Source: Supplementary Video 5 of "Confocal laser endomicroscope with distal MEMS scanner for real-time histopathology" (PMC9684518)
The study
The authors built a 2.4 mm wide confocal fluorescence probe with a tiny scanning mirror in its tip, passed it through the working channel of a standard colonoscope, and used it to image the colon lining of patients during routine colonoscopy.

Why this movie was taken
It is one of a set covering normal colon and several colon diseases. It shows the rectum of a patient with Crohn's colitis, imaged in vivo with the probe tip touching the mucosa. The single grey channel is fluorescein, a non-specific contrast dye (488 nm excitation) given intravenously or sprayed on the surface; which route was used here is not stated. Brighter means more dye signal. Images are horizontal optical sections, captured at 20 frames per second and post-processed (scan phase correction, noise filtering, contrast adjustment). The endoscope, gut movement and breathing can shift or blur the view. Field about 250 × 250 µm; scale bar 50 µm. No clock is printed.

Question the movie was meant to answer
What tissue structure, cells and dye distribution can be seen in the rectal mucosa of a patient with Crohn's colitis with this probe?

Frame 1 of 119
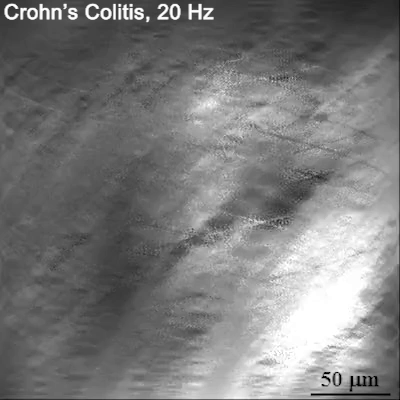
The rectal lining is a single sheet of absorptive and mucus-secreting goblet cells, folded into closely packed crypts that open onto the surface as round pits, with capillaries and immune cells in the lamina propria between them. Tight junctions normally seal this sheet. Fluorescein is small and binds no specific cell, so it reports where fluid can go: plasma, interstitial spaces, crypt lumens or surface mucus. In Crohn's colitis, other work shows that inflammation distorts or destroys crypts, makes vessels leaky and loosens junctions, letting dye cross compartments. The movie asks how much of that disorder this probe can show in a living patient.

Here the mucosa shows no recognisable array of round crypt openings, although a field only 250 µm wide would hold just a few. Instead, fluorescein is very unevenly distributed: an elongated, saturated pool roughly 100 µm long lies beside dimmer, oblique bands of tissue. The pool could be dye leaked into inflamed lamina propria, a distorted crypt lumen, or dye trapped in mucus or a surface groove; with the delivery route unstated, one frame cannot decide. Individual cells are not convincingly resolved, and motion may have stretched some of the streaks, so the disorder fits colitis without proving it.

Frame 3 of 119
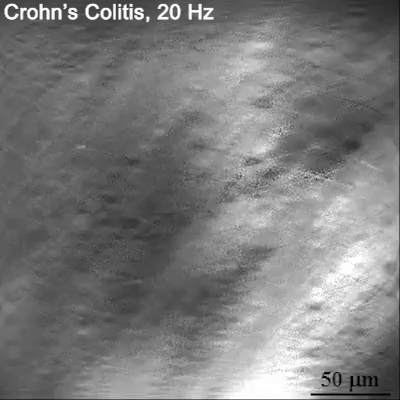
The rectal wall is sliding under the probe rather than remodelling. Within about 0.05 s (the second image only repeats the first), a dye-poor patch and the brighter tissue beside it travel together by roughly 40 µm. Cells crawl micrometres per minute, so gut movement, breathing or probe drift must be carrying the mucosa.

Because the patch keeps its place among its neighbours, it is probably real tissue that excludes fluorescein, such as crypt epithelium with intact membranes and mucin-filled goblet cells, though a fold lifted off the tip would also look dark. The dye pool now appears as a narrower, mottled band running out of the field, along the same line as the slide. It may therefore be part of a longer channel or a compact pool smeared by the motion. A furrow, a stretched crypt or leaky stroma could each hold dye this way; the change in width probably reflects motion, position or depth, since dye could hardly redistribute that far so quickly. Small dark spots approach cell size, but none can be identified as a cell type.

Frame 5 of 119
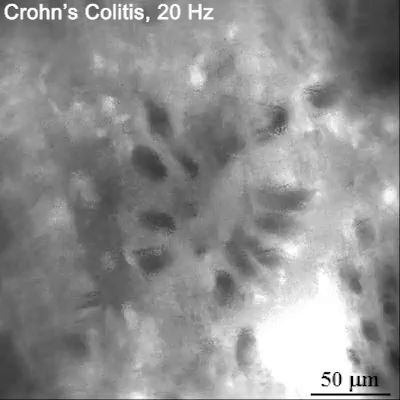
The rectal wall slows sharply against the probe, from nearly 40 µm to about 10 µm in each 0.05 s, and the epithelium now resolves into cells. Dye-excluding ovals about 15-30 µm long stand separately in a brighter background, which fits goblet cells: their packed mucin keeps fluorescein out, while neighbouring cells and the spaces between them look brighter. Many of these cells lie in a loose ring roughly 100 µm across, several with their long axes pointing inward, as expected where columnar cells line a crypt cut across. This crypt, if it is one, has kept goblet cells despite the colitis, though its outline is irregular and no lumen is clear.

The dye pool is actually compact, about 55 µm wide, so the channel I suggested was probably motion stretch. Similar dark cells lie on both sides, so the pool may be leaky lamina propria between crypts or a dye-filled lumen. Scattered bright spots about 10 µm wide could be capillaries, dye-filled cells or mucus.

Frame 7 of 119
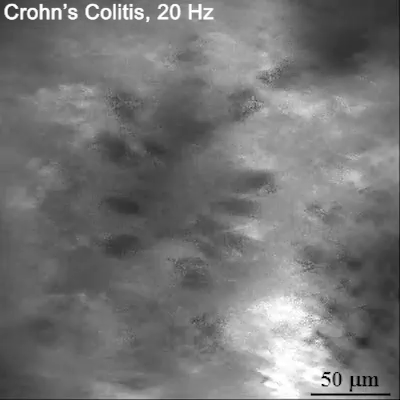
The rectal mucosa changes direction and keeps sliding. The presumed goblet cells travel about 25 µm together in a tenth of a second, with the second half of the move faster. The loose ring keeps its width and most of its cell order, as expected if one sheet of attached epithelium is being carried past the probe. That strengthens the case for a crypt, because scattered immune cells or debris would be less likely to hold this arrangement. Its interior is dim, without a sharp dye-filled lumen.

The dye pool loses its saturated, even appearance and becomes mottled, while several small bright spots fade and cell edges blur. Fluorescein is unlikely to have drained or cleared so fast; more probably, the tissue changed depth or contact as it slid, with motion adding blur. The fading therefore says nothing about barrier repair, and the pool could still be leaky lamina propria, a lumen or trapped mucus.

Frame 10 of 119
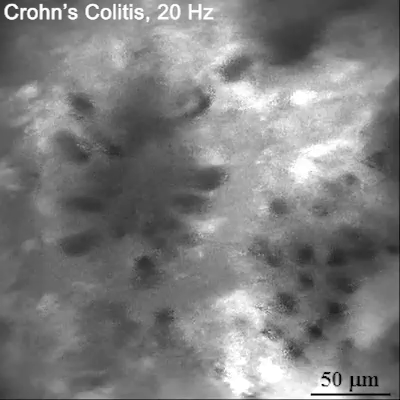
The rectal mucosa keeps sliding past the probe as one piece, now slowing. In about 0.1 s the presumed goblet cells and the dye pool move some 25-30 µm together. The pool is therefore held in or firmly on the tissue, which weakens, without excluding, the idea of loose surface mucus.

The slide carries a second group of about ten dye-excluding cells into view beyond the pool. They are rounder and smaller, about 10-12 µm, than the inward-pointing ovals of the first ring. They are probably also goblet cells, cut across their long axis in a neighbouring crypt or surface epithelium; inflammatory cells are a less likely alternative. With epithelium on both sides, the bright, patchy zone between best fits lamina propria holding fluorescein, and a bright streak there about 40 µm long could be a capillary. Whether that stroma is abnormally leaky cannot be judged without the dye route or a normal comparison. The overall brightening more likely reflects better contact or depth than new leakage.

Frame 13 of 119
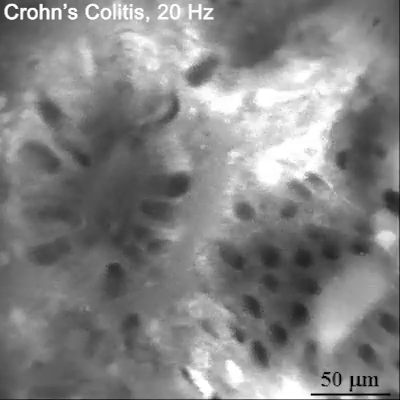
The second epithelial patch now looks like a crypt organised around a fluid space. As the mucosa slides a further 20 µm or so, slowing at the end, a smooth, evenly dye-filled slit about 65 by 25 µm comes fully into view, with presumed goblet cells on both sides. Fluorescein is therefore probably filling a crypt lumen, either sprayed in or leaked across the epithelium, while stored mucin keeps the goblet cells dark.

Several staggered rows of these cells lie between lumen and stroma. Colonic epithelium is one cell thick, so the crypt is probably cut obliquely, which would also lengthen its lumen; Crohn's distortion could contribute but is not required. The first ring, now sharper, has cells radiating from a dim centre, as in a cross-cut crypt with a narrow or out-of-plane lumen. Both crypts appear to retain plentiful goblet cells, so any mucin depletion here is not severe. The brighter stroma between them still cannot be called leaky.

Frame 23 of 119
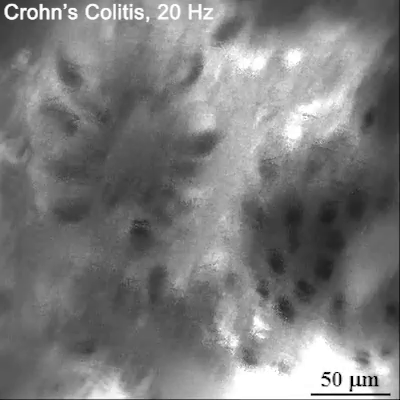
Both crypts keep their architecture while the rectal wall nearly stops for about 0.15 s, then reverses its slide. Their presumed goblet cells then travel together by roughly 30 µm in 0.25 s, more than half of it in the last tenth of a second. During the near-stop the second lumen keeps its width and dye signal, with no visible emptying or goblet-cell discharge. It dims progressively as the slide builds, by about 40% in all, and its edges soften at the end. The epithelium around it darkens too, so a change in depth or contact is the likelier cause.

The slide brings more of a large saturated zone into view on the second crypt's far side. Its position between epithelial patches fits lamina propria surrounding the crypt, though surface dye remains possible. Both bright zones outshine the lumen, but uneven depth and absorption prevent this from revealing the dye route. In other colitis studies, a lumen brighter than its epithelium is read as fluorescein leaking into the crypt (PMC3303710); however, the normal colon recorded with this probe also shows bright lumens, so a filled lumen alone is not evidence of a damaged barrier. The first bright zone now breaks into spots about 10 µm wide, possibly capillaries or dye-filled cells.

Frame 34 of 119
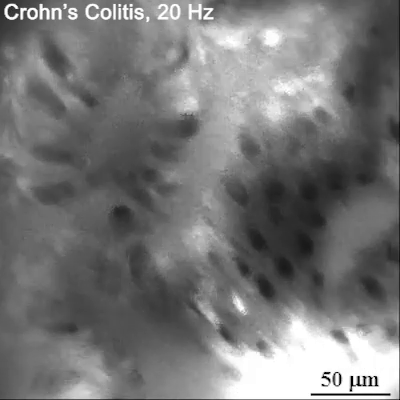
The first crypt now reads clearly as a rosette: presumed goblet cells about 25 µm long radiate from a smooth, angular centre some 40 µm across. They stay sharp during roughly a quarter of a second of near-stillness, before the mucosa slides some 12 µm in the last 0.15 s. That centre could be a dimly filled lumen or the pale apical ends of the columnar cells.

The second lumen regains a smooth edge and shows a curved, tapering outline, but it does not regain its brightness, staying more than a third below its earlier level. The softened edge was therefore motion, whereas the dimming outlasted it. The epithelium around the lumen is also darker than before, so a lasting change in depth or contact is likelier than emptying, which the movie cannot exclude. The slide brings another goblet-like cell on its far side into view, strengthening the case that epithelium encloses it. A faint pale strip runs from its tip toward the saturated stroma. It could be lumen leaving the focal plane or dye between cells, but no dye front moves along it.

The compact bright bodies in the stroma keep their places beside the crypts, and no blood-cell flow is discernible. Dye-filled cells therefore remain as plausible as capillaries.

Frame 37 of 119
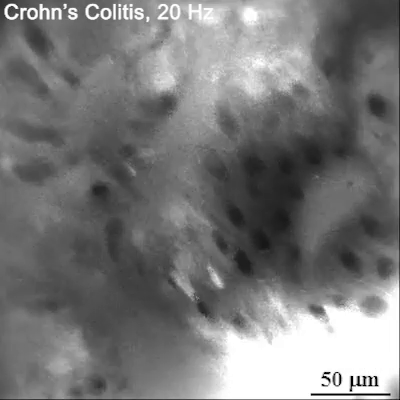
The second crypt now shows epithelium on both flanks of its dye-filled lumen, supporting the idea that this is one enclosed gland. The mucosa slides steadily by about 20 µm in 0.15 s, carrying the lumen's broad end and several more presumed goblet cells on its far flank into view. The near flank shows more staggered rows than the far one, as an oblique cut would produce. The lumen's signal stays even, and the faint strip at its tip carries no visible dye front.

Along the crypt's outer edge, fluorescein in the saturated zone appears to reach between the bases of dark cells as short, ragged streaks. These are probably lateral intercellular spaces open to the stroma. Because tight junctions lie near the luminal end, dye at the base does not by itself show a leak into the crypt. A rounder, paler body about 18 µm wide at this edge could be a goblet cell partly out of focus or a stromal cell; the saturation hides its surroundings.

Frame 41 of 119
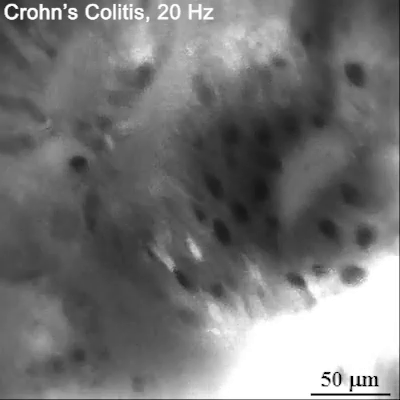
The second crypt stays intact as the mucosa slides another 22 µm or so in 0.15 s at a fairly steady pace, and its basal edge is now easier to read. Part of the saturated zone recedes from this edge by roughly 20 µm relative to neighbouring cells, exposing streaked tissue. Changed depth or contact is likelier than clearance of dye from the stroma, so my assumption that the zone's border marked the crypt's boundary was too simple.

One dark cell here shows a narrow, paler extension about 15 µm long, pointing away from the lumen. That fits a goblet cell, whose mucin-filled body tapers to a thin basal stem, although a stromal cell with a process is possible. The round body beside it darkens and gains a clearer outline but keeps its place, so it is probably a fixed cell coming into focus, not one circulating in blood. The lumen's dye stays even, with no visible discharge from the goblet cells.

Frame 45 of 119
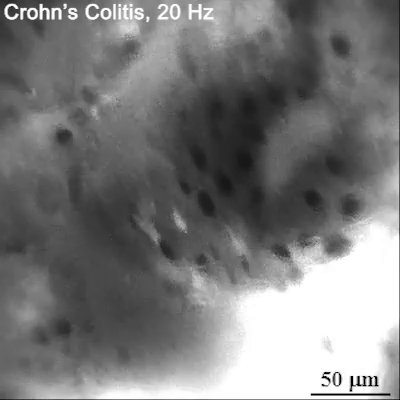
The second crypt stays intact while the mucosa slides about 20 µm in 0.15 s at a steady pace. Its presumed goblet cells keep their spacing, and the dye-filled lumen dims and softens only slightly with the last shift, so nothing suggests emptying or mucin release.

The slide carries much of the first crypt's rosette out of view and uncovers more of the saturated zone beyond the second crypt. That zone contains a dark sliver about 10 µm long and has a dimmer area on its far side, so it is bounded. A stromal strip before the next epithelium would fit, as would dye pooled in a surface furrow. Beside the round basal body, the bright border travels with the cells, as stromal dye against a crypt base would. Its diffuse end follows less faithfully, probably because depth or contact changes there.

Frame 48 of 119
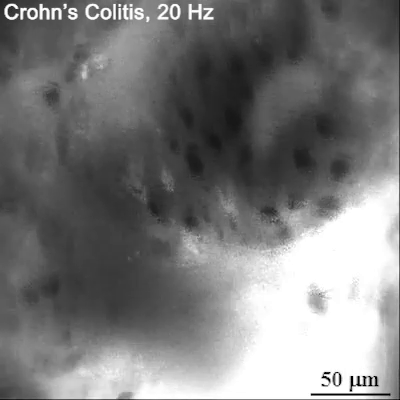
The rectal mucosa carries its dye-rich zone along with the second crypt, which suggests much of that dye is held in or on the tissue. Cells on both sides of the lumen slide about 26 µm in 0.15 s at a fairly steady pace. The dark sliver beyond the crypt travels with them, keeping its distance from the round basal body to within about 3 µm, while broadening into a body about 12 by 17 µm. It is probably a dye-excluding stromal cell coming into focus, possibly an immune cell, but a goblet cell of a neighbouring crypt or adherent mucus would also fit. A single body cannot show an inflammatory infiltrate.

The crypt's base now shows a smooth, convex outline where epithelium meets dye, as a basement membrane would produce. In contrast, the zone's diffuse end barely moves with the tissue, supporting changing contact or depth over dye spreading. The lumen dims by about a sixth and softens while keeping its outline, which fits a shift in depth or contact better than emptying.

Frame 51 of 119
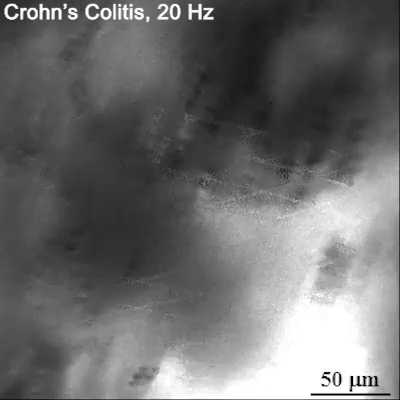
The stroma beside the second crypt proves less uniform than its saturated signal suggested. Between the crypt base and the dye-excluding body, the signal falls below saturation within about 0.05 s, while the mucosa speeds up, sliding roughly 30 µm over the whole 0.1 s. Fluorescein could hardly clear that fast, and the lumen and goblet-like cells blur at the same time, so the optical section or probe contact has probably shifted.

As the glare drops, the body I treated as a single cell shows two or three cell-sized lobes, then reads as a dark block about 25 by 35 µm that still travels with the tissue. It is probably a small cluster of dye-excluding cells: immune cells in lamina propria would fit Crohn's colitis, but goblet cells of another crypt are equally possible, and no nuclei or granules identify them. Its apparent growth is therefore exposure of deeper or hidden tissue, not swelling or cell recruitment. The crypt's convex base and faint lumen persist, without visible rupture or emptying.

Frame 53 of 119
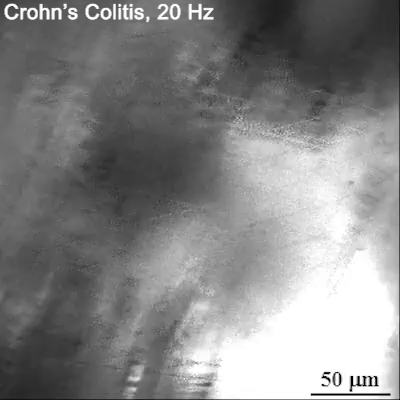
The rectal mucosa is now being dragged faster still, about 45 µm in 0.1 s or roughly one and a half times the speed just before, which probably explains the loss of cell detail better than any change in the epithelium. The crypt's convex base, the tip of the saturated zone and the block of dye-excluding cells all shift together by roughly this much, so crypt and stroma remain one attached tissue.

The block fades and merges with the dim tissue beyond it. Its lobes are no longer distinct, so my count of two or three cells was insecure, and neither immune nor goblet cells can be favoured.

The slide also uncovers more of several oblique bands, alternately dye-rich and dye-poor, about 10-15 µm wide. They persist and travel with the mucosa, so they are probably real: perhaps a neighbouring crypt's epithelium beside stroma, or dye in surface furrows. They lie nearly parallel to the motion, however, so stretch may exaggerate their length, and they cannot be taken as capillaries or distorted crypts.

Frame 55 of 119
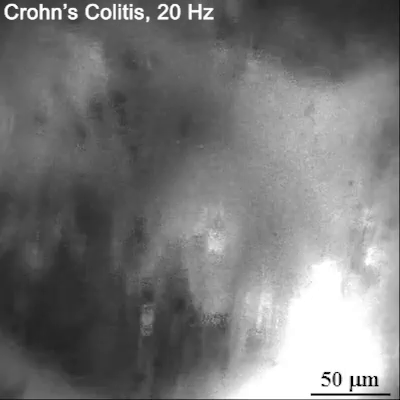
The crypt base and the stroma beside it stay attached as the rectal mucosa is dragged another 35-40 µm in 0.1 s, now past its fastest and slowing. The crypt's rounded outline survives, but the stromal signal changes sharply: it falls from near saturation to a smooth mid-level, and the saturated zone narrows. Its tip also lags behind the tissue instead of travelling with it. Fluorescein could not drain that fast, so changing depth or contact probably sets much of this brightness, which is another reason not to read it as a measure of vessel leak.

Two or three bright bodies roughly 10 by 18 µm now stand out and move with the mucosa. They could be capillary segments, dye-filled cells or trapped mucus. The bands I called probably real have broken up and tilted toward the motion, so many were probably stretched images of such bodies. A dim region more than 80 µm wide enters with a curved, paler rim. It could be another crypt, but with no cells resolved, tissue out of contact is equally possible.

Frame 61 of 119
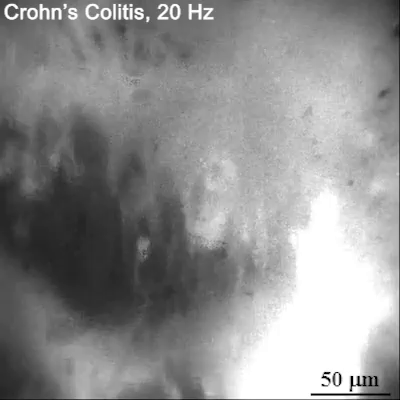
The rectal mucosa slides more slowly, about 45 µm in 0.25 s with slight acceleration at the end, and the large dim region proves to be a bounded part of the tissue. Its curved far rim travels with the bright bodies and comes fully into view, enclosing an area about 90 µm across with mottled, dye-rich tissue beyond. A crypt remains possible, but none of the goblet-like cells seen in the earlier crypts is resolved inside. Goblet-cell loss could explain that; a surface recess or tissue out of focus is at least as likely.

The saturated tip now moves with the tissue, so its earlier lag was temporary and some of this dye is probably held there. A dye-rich finger about 20 µm wide keeps its rounded end, as a stromal ridge or adherent mucus might. A thin, slightly bent strand trails from the smallest bright body: possibly a capillary or mucus thread, though no flow is visible. Several dark ovals about 10 µm long sharpen in the tissue just outside the dim region's near side and travel with the mucosa. They lie far from the earlier block, so they are different cells, perhaps goblet cells of another gland. The block itself can no longer be followed; a sharp dark spot near where it left stays fixed to the probe and is not tissue.

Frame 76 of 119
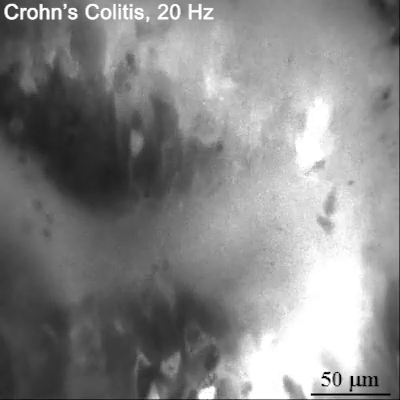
The rectal mucosa slides another 65 µm or so in 0.6 s, slowing near the end, and brings a third dye-poor, cell-rich area into view. A smooth dye-filled band about 50 µm wide separates it from the large dim region, as lamina propria would separate two crypts. The new area contains dark, goblet-like ovals among bright angular bodies 10-15 µm across, possibly dye-filled epithelial cells or widened spaces between cells. Such uptake would fit a damaged barrier but does not prove it. Pale lines inside the dim region persist as the tissue slows, so they are not just motion stretch and could be cell borders or capillaries.

The saturated zone splits as the signal between its parts falls, again probably through changing depth or contact. Here dark bodies shift against the tissue's motion by over 20 µm in about 0.2 s, suggesting loose mucus, shed cells or debris; cells moving in a vessel are less likely. A few other dark spots stay fixed to the probe, so not every cell-sized dark spot is tissue.

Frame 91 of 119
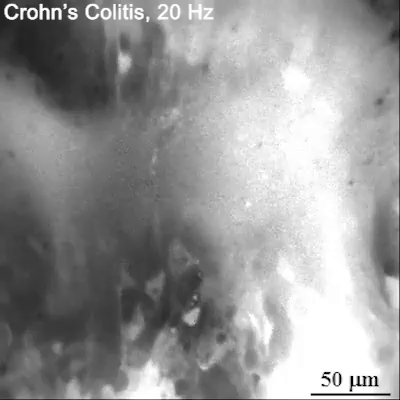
The third epithelial area now looks more like a crypt-sized patch: about 80-90 µm of dark goblet-like cells, with dye-rich tissue on opposite sides but no clear lumen. The mucosa slides about 50 µm in 0.65 s, fast at first, slow in the middle, then briefly fast again. Throughout, the bright angular bodies keep their spacing from each other and from the bright body in the large dim region, so they are attached tissue, not drifting mucus. One contains a dark spot about 7 µm wide, possibly a nucleus in a dye-filled cell, though stored mucin also stays dark with fluorescein (PMC3303710). Such uptake would suggest damaged or dying epithelium, but stromal cells or dye between cells remain possible.

The loose dark bodies vanish within 0.15 s, having washed away or left focus. The split saturated zone brightens and rejoins while its upper part lags the tissue, so that split was optical. A broken line of specks in the stroma-like band may be a capillary, but shows no discernible flow.

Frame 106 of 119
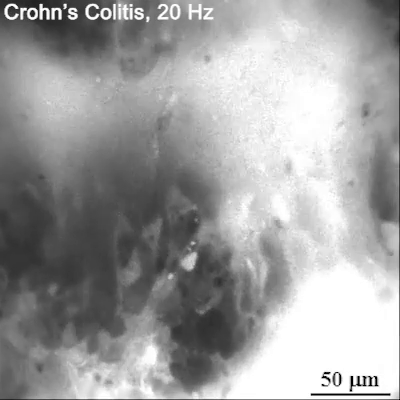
The third epithelial patch now reads better as part of a crypt, although no lumen is resolved. The mucosa slides about 33 µm in 0.6 s, fastest early on, and uncovers a rounded mass of dark, goblet-like cells packed close together. Along its flank, elongated cells up to about 30 µm long alternate with narrow dye-rich slits, probably lateral spaces between columnar cells, and the mass meets the saturated zone along a convex edge, as a crypt base would meet stroma. These cells still exclude dye, so any barrier damage here is not uniform. The brightest angular body travels with them.

The line of specks I called a possible capillary moves only about 10 µm, while the tissue on both sides moves roughly 30-35 µm, so a mucus thread or debris between probe and mucosa is more likely. A small dark body beside the flank even drifts against the tissue, as loose debris would. The broad glow beside it also stays near the probe, which means it cannot map stromal leakage. The dye-rich patch below loses saturation as it slides inward, again more probably through depth or contact than clearance.

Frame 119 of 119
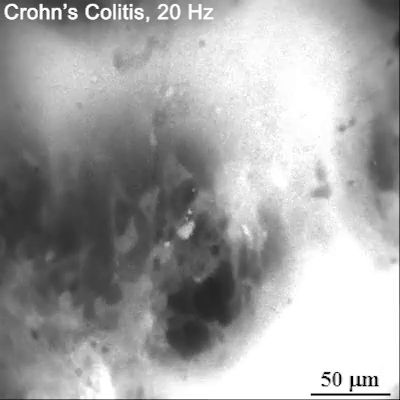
The third epithelial patch now looks more like a rounded crypt end still rich in mucin. The mucosa barely moves for about 0.15 s, then slides some 17 µm, mostly in the next quarter-second, bringing the mass's smooth lower end into full view. Its dye-excluding lobes darken and sharpen but remain about 25-40 µm wide, probably clusters of goblet cells or deeper mucin rather than single swollen cells. Their darkening fits a shift in depth, not mucus production. A paler rim separates them from the saturated zone, so I placed the epithelial boundary too confidently along that zone's edge.

Several dark bodies over the dye-rich area beside this crypt drift against the tissue's slide: one travels about 25 µm in 0.3 s, blurs and disappears, and a pair creeps about 10 µm the same way. They are probably debris or mucus in a dye-filled film, making at least part of that area surface fluid rather than stroma; cells in a vessel are less likely, as no vessel wall bounds their path. The angular bodies still travel with the epithelium, and one pale neighbour reveals a dark, nucleus-sized spot; dye uptake is possible, but barrier failure remains unproven.

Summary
The rectal lining is a one-cell-thick epithelium folded into crypts. Goblet cells store mucin, which fluorescein leaves dark (PMC3303710), while dye fills spaces open to fluid. Over about 4.9 s (99 distinct images at 20 per second; every sixth frame of the file repeats the one before) the mucosa slid past the probe in bursts, once reversing direction, and I saw no clear secretion, cell migration or vessel flow. By 0.5 s two probable crypts were visible: a rosette of goblet-like cells around a dim centre, and an obliquely cut crypt with a dye-filled lumen. The second crypt kept its architecture to about 1.95 s while its neighbour left the field, but its lumen lost more than a third of its brightness by 0.9 s and did not regain it. The epithelium around it dimmed too, so depth or contact probably changed. A fast drag, peaking at 2.05-2.2 s, then blurred cell detail. From about 2.7 s a third, mucin-rich epithelial patch slid into view, and by 4.9 s it looked like a rounded crypt end beside a saturated zone, with loose dark bodies drifting against the tissue's slide nearby. Most brightness changes were too fast for fluorescein clearance and probably reflect depth or contact. Some zones I first read as stroma may be surface fluid.

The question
The movie answers this partly. It shows crypt-like epithelium, many individual dye-excluding goblet-like cells and one probable lumen, most clearly in frames 13, 34 and 45. Fluorescein is brightest in patches between or beside crypts, intermediate in that lumen and lowest in goblet-like cells (frames 13, 45). Frames 106 and 119 add dye-rich slits between probable columnar cells and a less certain crypt end. The companion movie of normal sigmoid colon shows rounded crypts with uniformly dark walls, small bright lumens and cellular stroma between them. Crypts here are less regular, with a longer lumen and single goblet-like cells resolved, but site and depth differ. The movie cannot establish leaky vessels, barrier failure or immune infiltration: the dye route is unknown, lumens are bright in the normal colon too, and no flow or definite immune cell is visible. Frames 1 and 55 are limited by motion. Irregular crypt shapes fit Crohn's colitis but are not diagnostic.

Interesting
1. One crypt has an evenly dye-filled lumen, whereas the neighbouring rosette has a dim centre (frame 13). Crypts may differ in leak or in filling from the surface. In active ulcerative colitis, a lumen brighter than its epithelium has been read as leak (PMC3303710), yet the normal colon movie shows it as well. Confidence is high in the contrast, low in the cause, since depth differs. Timed depth stacks after intravenous dye, repeated with sprayed dye, could separate these.

2. The last crypt holds dark lobes 25-40 µm wide (frame 119), much larger than the 10-12 µm goblet-cell profiles seen at 0.35 s. They could be goblet-cell clusters, retained mucin or out-of-focus tissue. Confidence is moderate that they are tissue, low in their identity. A targeted biopsy stained for MUC2 and E-cadherin, plus a depth stack, would test this.

3. Bright angular bodies about 10-15 µm across travel with the third patch, and one or two of the pale bodies there contain a dark, nucleus-sized spot (frames 91, 119). They could be damaged epithelial cells that took up dye, stromal cells or widened intercellular spaces; the spot could also be mucin. Confidence in cell uptake is low. A nuclear dye such as acriflavine, and matched biopsies stained for cleaved caspase-3, could distinguish them.

